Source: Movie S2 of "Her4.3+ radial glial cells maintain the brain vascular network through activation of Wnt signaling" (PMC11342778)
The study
The authors label her4.3+ radial glial cells (RGCs) in zebrafish with nitroreductase (NTR), an enzyme that converts the prodrug metronidazole (MTZ) to a toxic product inside the cells carrying it. This is a method for ablating chosen cells. They then examine the brain vasculature.

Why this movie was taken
To follow living vessels and RGCs over time under MTZ. The larva is Tg(her4.3:mCherryNTR; kdrl:GFP): red marks her4.3+ RGCs, green marks kdrl+ vascular endothelial cells. Confocal time-lapse of the head from 80 to 88 hours postfertilization; the printed clock runs from 0 to 478.9 min. The paper's standard treatment is 5 mM MTZ for 20 h from 3 days postfertilization. Left panel: overview; right panel: magnification of the dashed box. The white arrow indicates a single vessel. Only an MTZ-treated larva is shown, with no control panel. Scale bars 100 µm.

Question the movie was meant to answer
What happens, if anything, to the intracerebral vessels and the her4.3+ cells during MTZ treatment, where and when?

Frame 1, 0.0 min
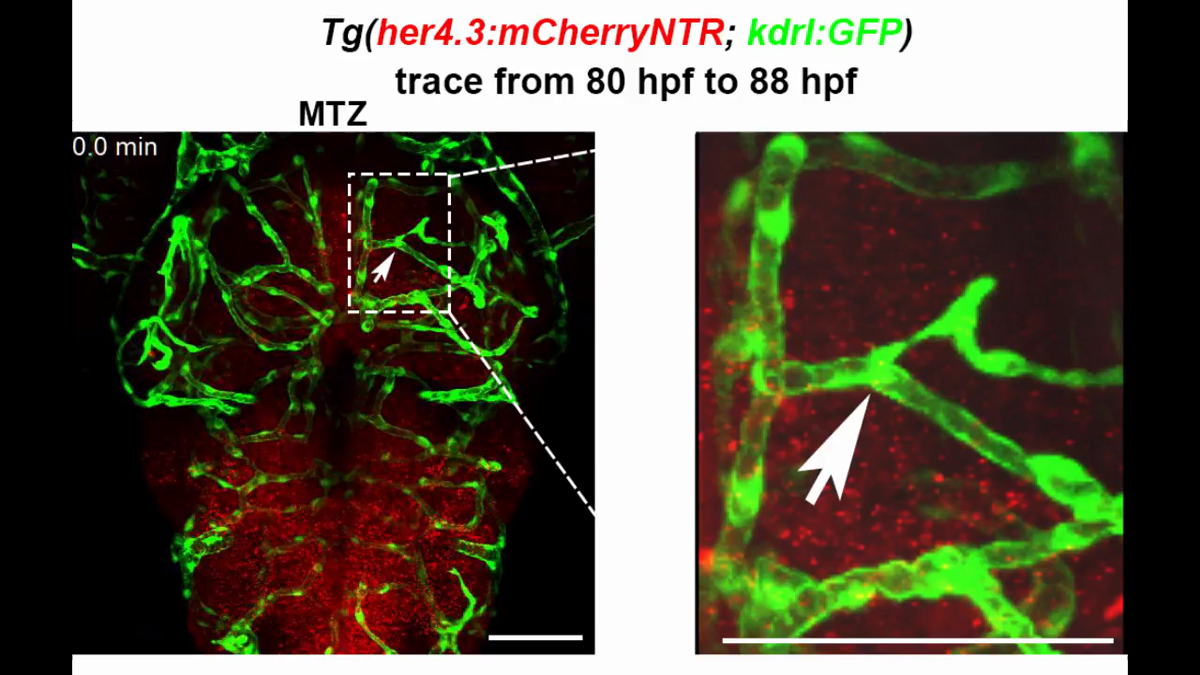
The larval brain is being perfused by a young vessel network still under construction, embedded in tissue built around radial glia. These her4.3+ cells are progenitors that also serve as scaffold; typically their bodies lie near the ventricle and long processes cross the tissue toward the pial surface. In other work, radial glia support brain vessels through contact and secreted cues such as Wnt and VEGF ligands, although around the spinal cord their ablation increases venous sprouting (PMC5123865). Here NTR should make MTZ toxic inside them, testing whether endothelium that lacks the enzyme depends on them.

At the start the intracerebral network is continuous through midbrain and hindbrain. In the magnified midbrain region, paired kdrl:GFP walls around a darker core show that endothelial cells have formed lumens, including both wider limbs meeting at the arrow. A third limb narrows to a strand without a resolvable lumen, then joins a branch with a blunt free end: a growing sprout or a regressing one, which one frame cannot decide.

her4.3 mCherry is strongest in the hindbrain and mostly punctate, with few clear radial processes. A DMSO-treated larva of similar genotype and age, in the companion movie, looks punctate too, so the puncta are probably the reporter's usual look at this resolution and are no sign of injury by themselves. Several larger mCherry-positive bodies also lie in the midbrain. If dosing began at 3 days, MTZ has acted for about 8 hours, so this is no untreated baseline.

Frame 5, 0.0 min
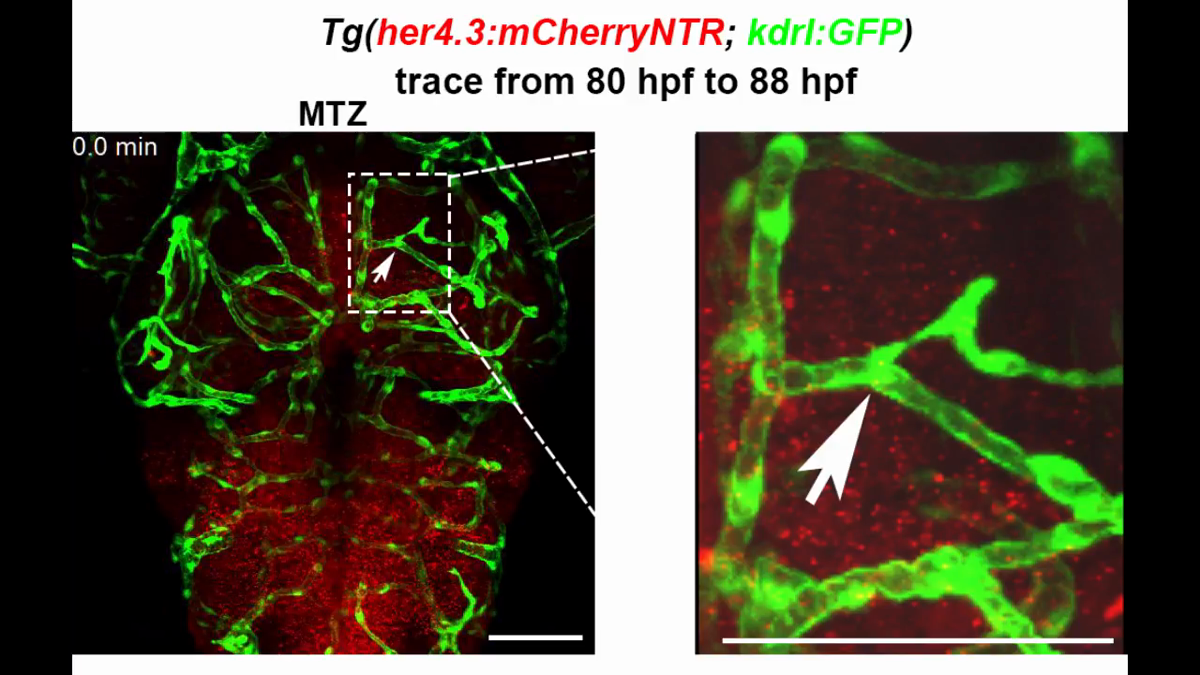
No biological time has passed: the clock still reads 0.0 min, so the endothelium and radial glia are in the same state as before. The arrowed junction, its two lumenized limbs, the thin strand and the blunt-ended branch all keep their shape, and the her4.3 mCherry puncta keep their positions. This says nothing yet about whether the vessels are stable under MTZ, because even a fast-moving endothelial tip could not show growth or retraction without elapsed time.

The open question stays with the thin strand. If that connection is being pruned, the strand should thin further and break as its endothelial cells withdraw into neighbouring limbs; if it is a new connection, it should widen and open a lumen. Loss of the lumenized limbs at the arrow would be a stronger sign of vessel regression, since it would mean that established tubes are being dismantled.

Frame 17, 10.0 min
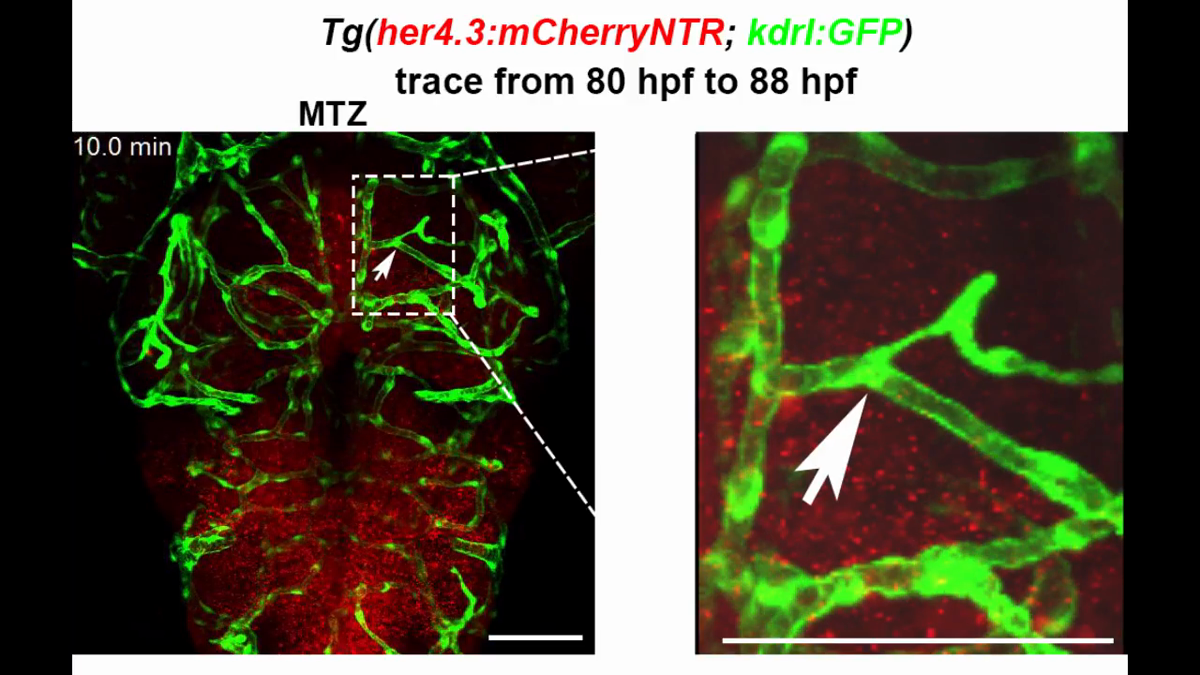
Ten minutes into the recording, the endothelium is holding its architecture: the arrowed junction still joins the same lumenized limbs, and the thin strand still bridges to the blunt-ended branch. That branch has neither extended nor withdrawn measurably, so the choice between growth and pruning stays open. No established tube has broken or visibly collapsed.

The clearest change is local. Where the longer limb nears its far junction, the bulging endothelial wall has become smoother and more elongated, with the tube still open. This probably reflects an endothelial cell body shifting or flattening along the vessel, or a pulse of flow reshaping a soft wall; a slightly different optical sampling could contribute. It is not evidence of regression.

her4.3 mCherry remains punctate and strongest in the hindbrain, with no clear loss of signal. Any glial injury is therefore not yet matched by visible vessel dismantling here, though ten minutes is too short to rule out dependence.

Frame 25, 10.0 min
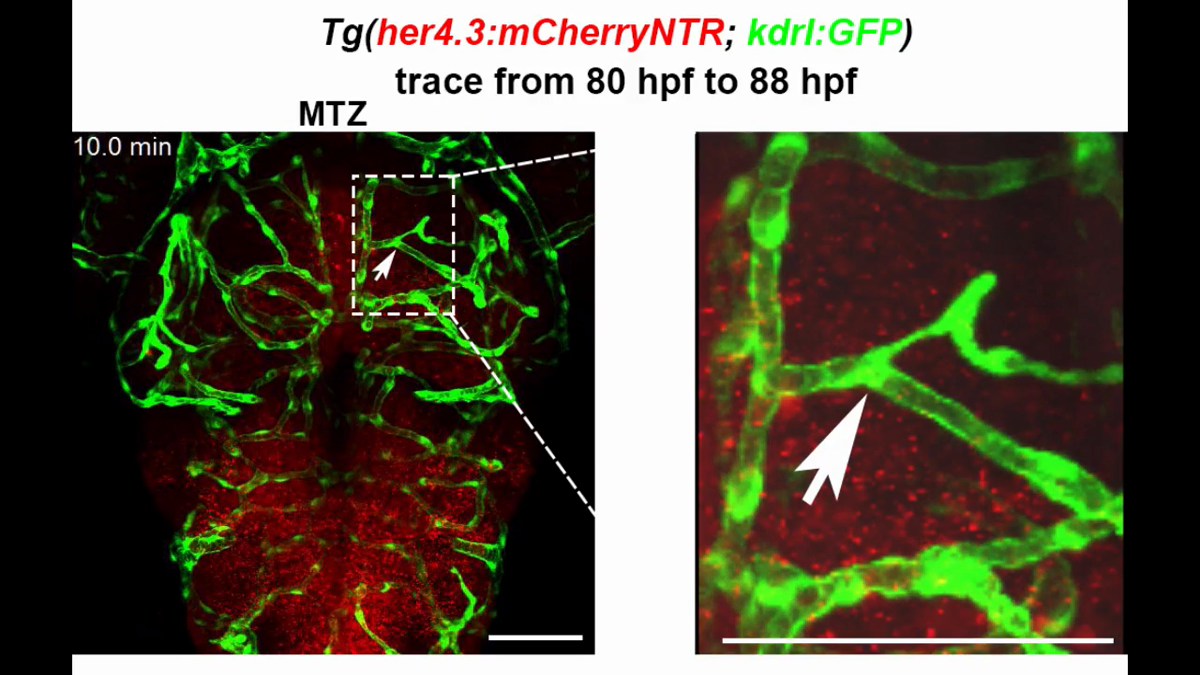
The endothelium and radial glia have had no time to change: the clock still reads 10.0 min, and this is the same recorded moment held on screen. The arrowed vessel keeps its open limbs, its thin strand and its blunt-ended branch, and the her4.3 mCherry puncta stay in place, so the hold adds no evidence that the vessels are stable under MTZ.

It also cannot show whether the smoother wall on the longer limb is lasting remodelling or a passing change in shape. Later time points can separate the two: a shifted endothelial cell body should keep its new position or move on along the tube, whereas a flow-driven distortion should relax.

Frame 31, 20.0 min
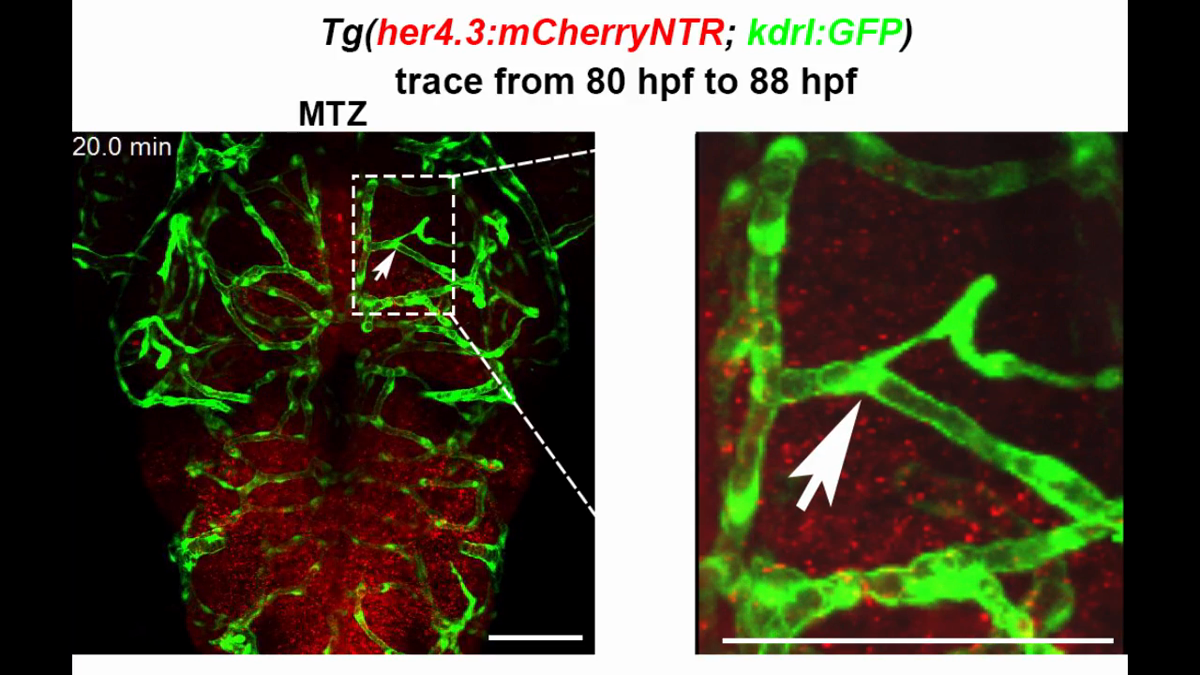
The arrowed vessel is still a connected, open tube 20 minutes in, with endothelial remodelling confined to its walls. The short limb now encloses a rounded lumen pocket next to the junction, and the longer limb shows a clearer cavity beside its thick wall near the far end. Endothelial cell bodies shifting along the tube, or local swelling of the lumen, could do this, though a small focus change could also expose the cavities. The wall there remains elongated, which weakly favours a lasting rearrangement over a flow pulse.

The thin strand looks straighter, as if under mild tension, but neither breaks nor opens a lumen, and the blunt tip has not clearly moved. Growth and pruning both remain possible.

her4.3 mCherry stays punctate and hindbrain-rich, without clear loss. One lateral vessel on the opposite side looks partly reduced, but so abrupt a change may reflect depth, so I would not call it regression.

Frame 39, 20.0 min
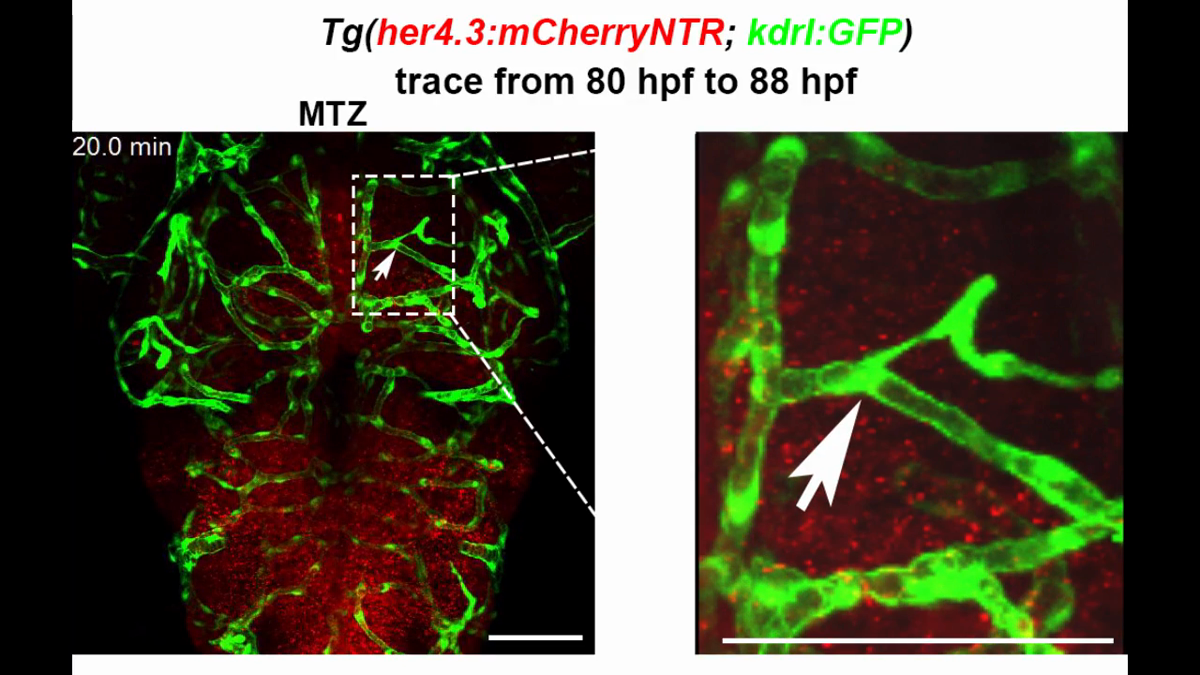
The endothelium and radial glia are still at the 20.0 min time point, so no growth, pruning or glial loss can be read from this interval. The arrowed vessel keeps its rounded lumen pocket, its open longer limb, the thin strand and the blunt tip, and the her4.3 mCherry puncta hold their places. The hold therefore cannot tell whether those lumen pockets are lasting remodelling or a passing shape.

The held view does show where the glial signal lies relative to this vessel. Within the magnified midbrain, mCherry puncta are denser in the tissue enclosed between the longer limb and the vessel behind it, and sparser around the thin strand and blunt tip. If local glial support matters, these segments might fare differently, but that is a guess: sparse signal could mean fewer her4.3+ processes, earlier glial injury or simply a different depth.

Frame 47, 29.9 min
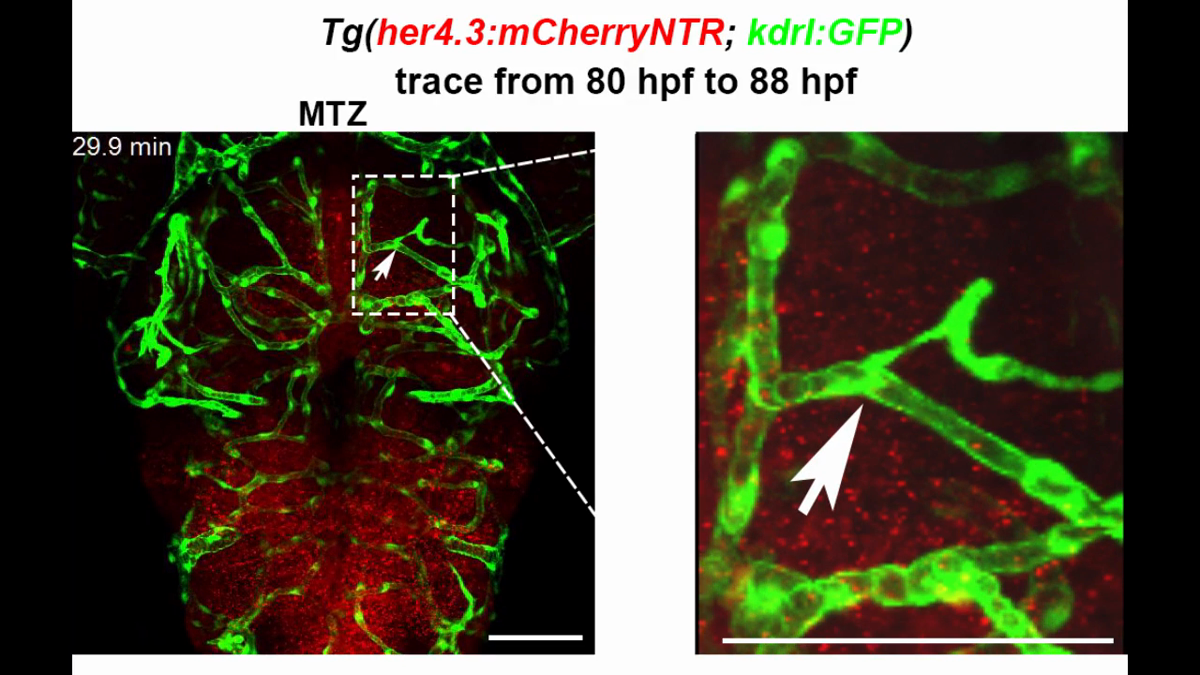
The arrowed vessel is still being reshaped rather than dismantled at about 30 minutes: its junction stays connected and both main limbs remain open. In the longer limb, the bright endothelial swelling near the far junction has become more compact around a slit of lumen, and the clear open tube now reaches slightly closer to it. This reversal weakens my earlier suggestion that the elongated wall was a lasting rearrangement; endothelial cell bodies are probably shifting and changing shape, perhaps with flow.

Rounded profiles persist in the short limb and are clearer in the vessel behind. They could be local lumen bulges or blood cells outlined by the endothelium, so they are not evidence of collapse. The thin strand still bridges to the unmoved blunt tip.

The lateral vessel that looked reduced on the opposite side is visible again, supporting a depth effect over regression. her4.3 mCherry remains punctate without clear loss, so any glial injury still has no visible vascular consequence here.

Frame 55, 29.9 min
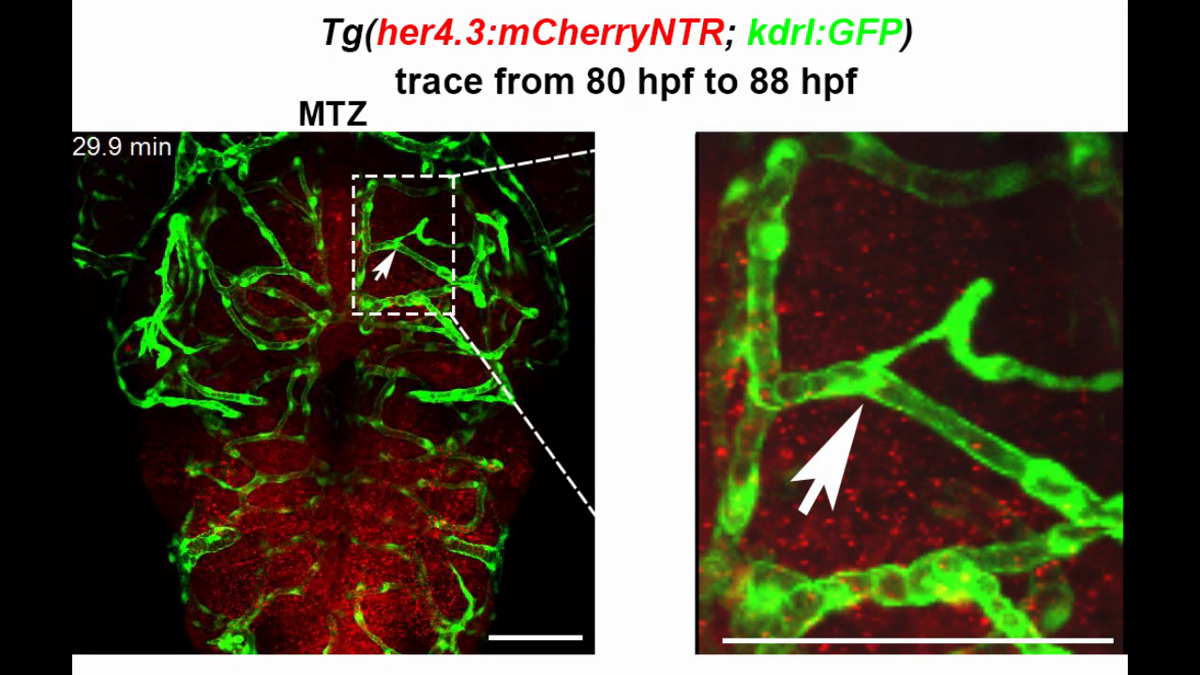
The endothelium and radial glia are still at the 29.9 min time point, so this interval shows no pruning, growth or glial loss. The arrowed junction, both open limbs, the thin strand and the her4.3 mCherry puncta are unchanged, which cannot count as stability under MTZ.

The held view does bear on the blunt-ended branch. Its endothelial cells carry dense kdrl:GFP without a resolvable lumen, and the free end is rounded, with no visible filopodia. In other work, actively sprouting brain endothelial tip cells extend fine filopodia, so a smooth tip leans slightly toward a paused or retracting branch. That is a weak inference, because thin filopodia could be too faint to see here and a sprout can pause between advances. Displacement of the tip, or thinning of the strand, at later times would be better evidence.

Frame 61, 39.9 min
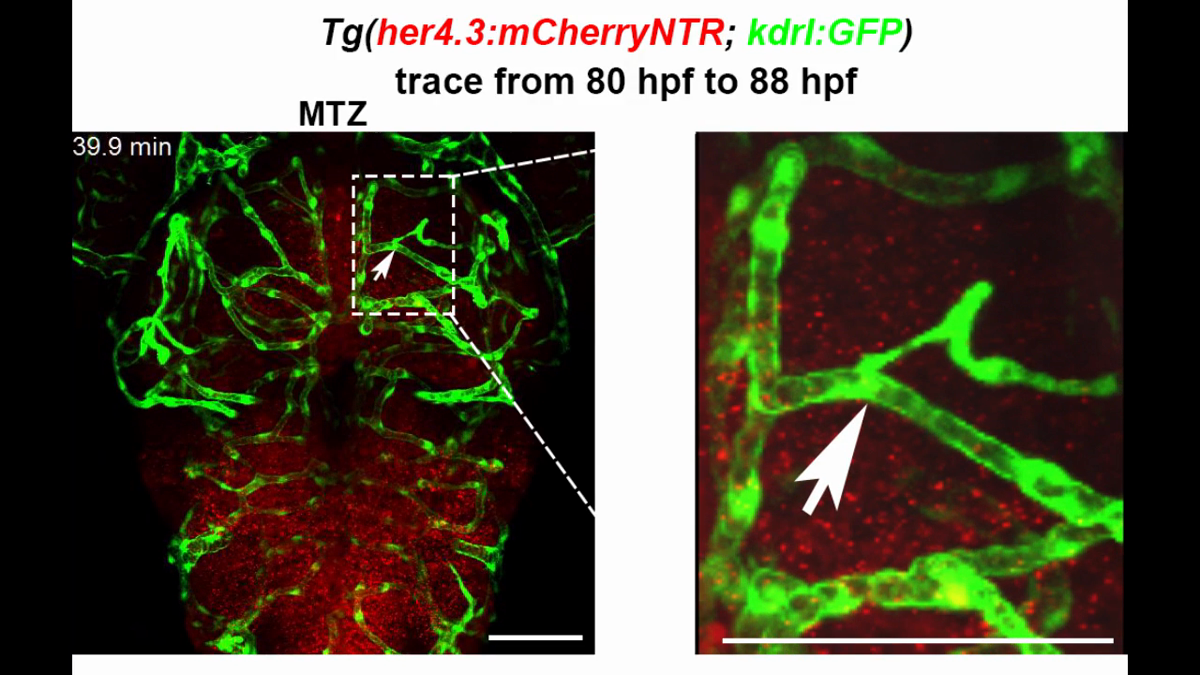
The arrowed vessel remains connected and open at about 40 minutes, but its longer limb looks slightly slimmer just past the junction, with less even lumen clearing between its endothelial walls. A small drop in flow or pressure, or endothelial cells changing shape around the tube, could do this. The difference is close to the variation already seen between time points, so it would count as early constriction only if it persists or deepens.

In the vessel behind, the rounded profiles have become less distinct, while one remains in the short limb. That favours passing blood cells or transient lumen shapes over fixed compartments in the rear vessel, though sampling every ten minutes cannot show movement through it.

The thin strand still bridges to the blunt-ended branch, whose tip has neither advanced nor withdrawn. her4.3 mCherry stays punctate without clear loss, so the movie still shows no vessel regression to connect with glial injury.

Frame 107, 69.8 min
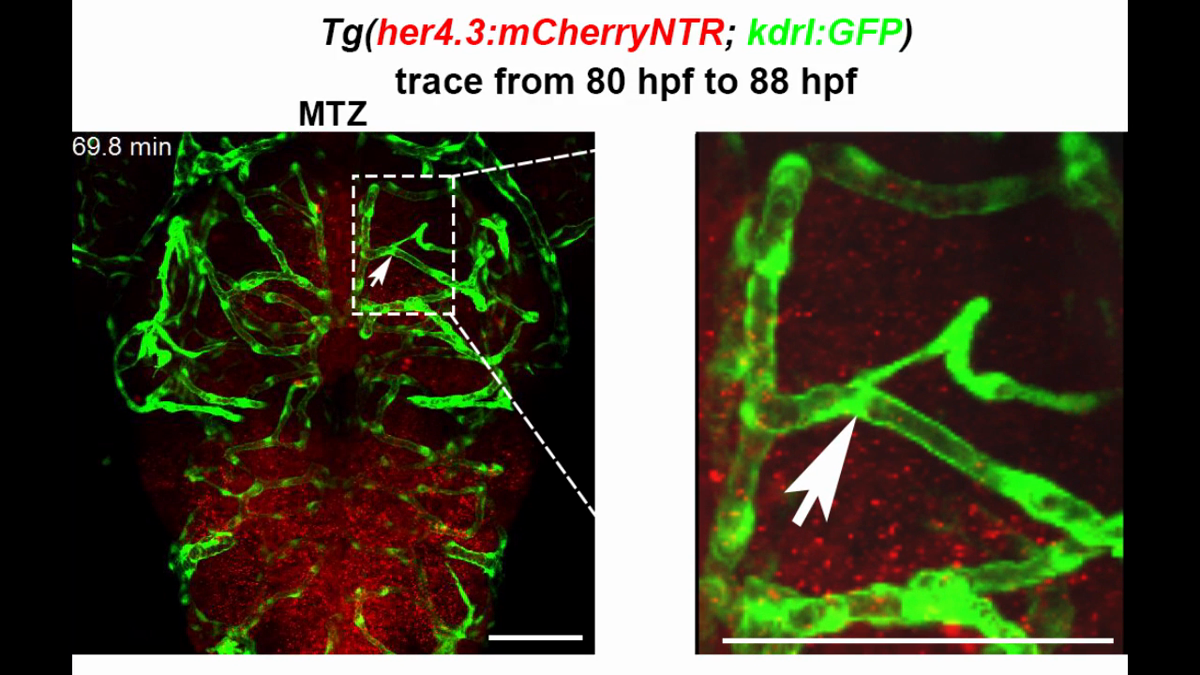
The arrowed vessel has recovered a clear, open lumen by about 70 minutes, so the slimming I flagged in the longer limb at 40 minutes was not early constriction. The cavity between its endothelial walls became distinct by about 50 minutes, less even at 60 and sharp again now. Such swings fit changing flow, lumen pressure or passing blood cells better than progressive narrowing, although small focus changes could contribute.

The endothelium is fading at the far end of the side limb. Its outermost stretch, still a clear cord at 40 minutes, loses most of its kdrl:GFP between about 50 and 60 minutes and is only a faint thread by 70. Endothelial cytoplasm could be withdrawing from a poorly perfused link, which leans weakly toward pruning; tilting out of the imaged depth could look alike. The bridging strand to the fork stays roughly 2 to 3 µm wide, the blunt tip keeps its distance from the junction, and nothing there has broken.

her4.3 mCherry remains punctate and hindbrain-rich. Puncta look somewhat sparser between the longer limb and the vessel behind, but only at this time point, so glial loss is not established.

